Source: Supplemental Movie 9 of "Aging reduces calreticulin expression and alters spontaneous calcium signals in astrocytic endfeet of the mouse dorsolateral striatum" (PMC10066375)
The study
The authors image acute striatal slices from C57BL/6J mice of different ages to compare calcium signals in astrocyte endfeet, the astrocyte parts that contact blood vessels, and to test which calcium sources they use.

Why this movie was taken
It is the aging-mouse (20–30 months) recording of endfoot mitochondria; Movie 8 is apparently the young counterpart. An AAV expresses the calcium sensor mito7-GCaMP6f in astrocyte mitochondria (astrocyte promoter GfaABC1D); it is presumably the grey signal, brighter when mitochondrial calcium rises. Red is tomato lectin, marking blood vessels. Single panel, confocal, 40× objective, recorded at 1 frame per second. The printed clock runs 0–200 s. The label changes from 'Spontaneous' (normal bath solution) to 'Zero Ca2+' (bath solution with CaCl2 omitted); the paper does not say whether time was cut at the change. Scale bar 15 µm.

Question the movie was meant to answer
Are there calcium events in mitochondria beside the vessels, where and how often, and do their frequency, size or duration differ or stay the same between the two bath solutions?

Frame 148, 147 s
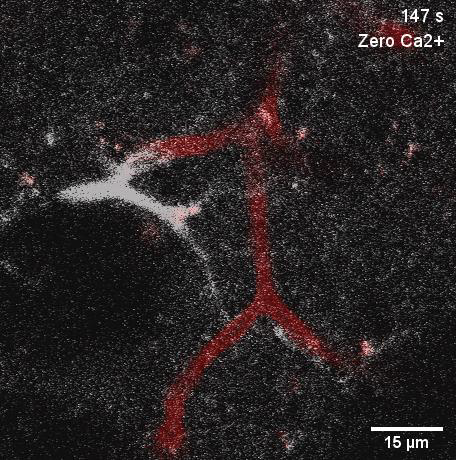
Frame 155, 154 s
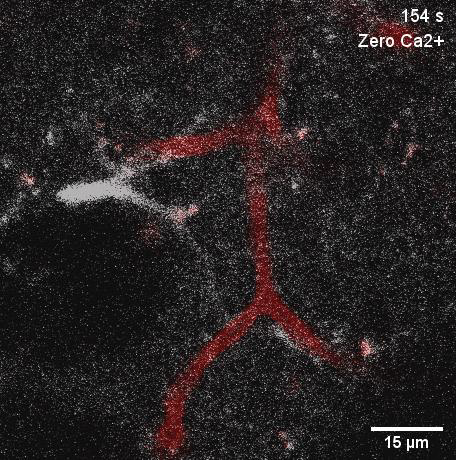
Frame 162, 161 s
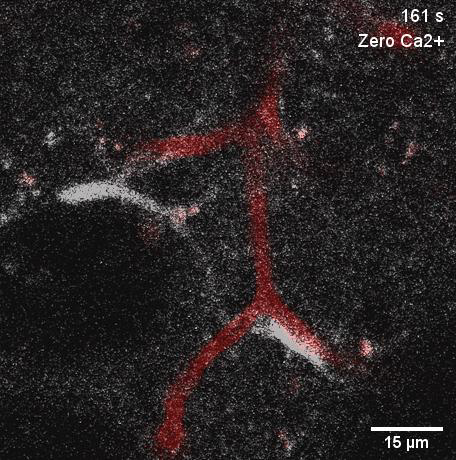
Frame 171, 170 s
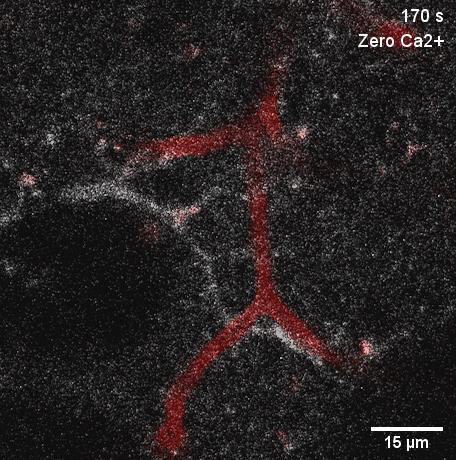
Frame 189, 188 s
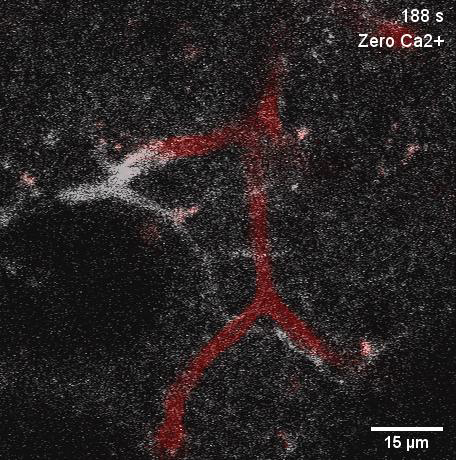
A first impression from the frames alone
Possible endfoot-to-endfoot relay that bypasses the astrocyte's thick process. Seen: under the zero-calcium label the lower endfoot fires first (158-161 s). The thread then brightens from its capillary end (164-168 s), the arching twig beyond the branch point brightens (about 170-177 s), and the mid-capillary patch peaks at about 178 s. Over the same time the thick process only unloads. The notes treat the failed inward relay and the later twig-to-patch rise as two events. Read together, they look like one slow signal that starts at one vessel contact, turns at the branch point and reaches another contact on a different capillary segment. Inference: the thick process had just fired (147-165 s) and was probably refractory, while the twig and patch had last been active at about 132-135 s. Local refractoriness could then act as a switch that routes calcium between vessel contacts without involving the cell's core. It happened once, the mid-thread signal is weak, and chance succession of independent domains is possible.

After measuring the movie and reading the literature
Probably two calcium events, not one relay
In one aged mouse brain slice, a mitochondrial calcium signal ran from an astrocyte's foot on a capillary up a thin thread and faded before the branch point, and a twig beyond it lit up seconds later with no visible link, so the suspected relay between two vessel contacts is more likely two separate events.

Did calcium, read through astrocyte mitochondria, pass from one vessel contact to another through a branch point while skipping the thick process? A direct test needs cytosolic imaging or a stimulus, and neither is available. What can be tested is continuity, order and repetition, in one movie.

The parts exist. The lower endfoot rises at about 159 s, a front climbs the thread to 165 s, the twig brightens at 170-171 s and the capillary patch peaks at 178-179 s, while the thick process only declines. Drift and background change do not explain them.

The connection was not found. The front fades at 38-40 µm along the path, and the branch point shows no rise: 86.7, 84.0, 82.8 and 81.4 across the sequence, against 61, 82, 61 and 58 in the thread. In other events the same branch pixels rise by about 75-85 units. A thread-sized transient of 20 units injected there is detected at z 3.6, but one of 12 units reaches only z 2.0. A front of the thread's size is excluded; a strongly faded one is not.

The twig's order leans the same way without settling it. The distal gap leads the stub (P 0.98), but the arch leads the stub only at P 0.88.

Repetition is weak. Of six lower-endfoot events, one shows the ordered inward front; in the others the thread leads, or the order is mixed. Delays to the next patch event are 19, 41, 2, 14 and 17 s, no better than shifted data (p 0.17), and the 17 s correlation loses significance without the candidate (p 0.55).

Several results point the other way. The 17 s lag remains the best one after removal (r 0.38). A small upper-thread residual persists at 168-171 s. At 74-87 s the order was thread, branch, twig, patch. That wave began in the thread, lit the branch and was joined by the thick process, so it is not the proposed bypass, yet the path may conduct.

In the young-mouse Movie 8, 15 of 15 events detected along two endfoot strips covered only 14-64% of the strip; this shows local domains there, nothing about relays.

I judge two unlinked events most likely, at 78%; cause and refractoriness are untested. The source paper reports expanding endfoot waves and mitochondrial event rates, and I found no event order between endfeet in the passages and Figures 2 and 7-9; its supplement was unreadable. Independent endfoot and process signals are already known for cytosolic calcium (PMC7758506). What remains is one mitochondrial example.

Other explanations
(a) A signal that crosses the branch faintly, or in cytosol or ER without visible mitochondrial uptake; about 14%. For: points 2, 4 and 5 above and the 12-unit detection limit; the sensor reports only the matrix. Against: no rise at the branch, gap leading stub (P 0.98), weak repetition. Needs simultaneous cytosolic imaging; not available.
(b) Another route, including a neighbouring cell or out of plane; about 6%. Against: no front along the vertical capillary or horizontal twig at 162-178 s. Out-of-plane routes cannot be tested.
(c) Drift, bleed-through, bleaching or noise; about 2%. Against: a check and z of 10-12 in the twig.
(d) Local refractoriness as a routing switch (a mechanism within a): untested. The branch had fired about 25 s earlier; its shortest other interval was 28 s, so refractoriness is neither shown nor excluded.

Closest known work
Nearest: PMC7758506 (opened, keyword passages), cortical astrocytes in awake mice: endfoot, process and soma calcium spread from separate hot spots and appeared independent. Same: independent domains that spread. Differs: cytosolic, stimulus-evoked.
PMC11089000 (opened): signals travel from distal processes to the soma; some decay and fail, depending on earlier calcium level. Differs: cytosolic, hippocampus in vivo, not endfeet.
PMC11649242 (opened): domains stay local unless about 23% of the arbor is active. Differs: cytosolic, evoked.
PMC10066375 (opened): the source.
What is left as new: one example, in mitochondria of one aged slice, of an endfoot front fading below a branch point. Titles and openings from searches 23-28 and 33 described no relay between two endfeet of one astrocyte.

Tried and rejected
Hidden rise on a decaying branch baseline: none found, sensitive only to about 20 units (z 3.6). Routes by vertical capillary or horizontal twig: no front. The 17 s lag as repeated coupling: not significant without the candidate, though still the best lag; the shift null also gave p = 0 for other pairs, so it is poorly calibrated. My first statement that the twig clearly spread inward is withdrawn to suggestive, since stub versus arch is only P 0.88. A check failed on an import and a check printed nothing.

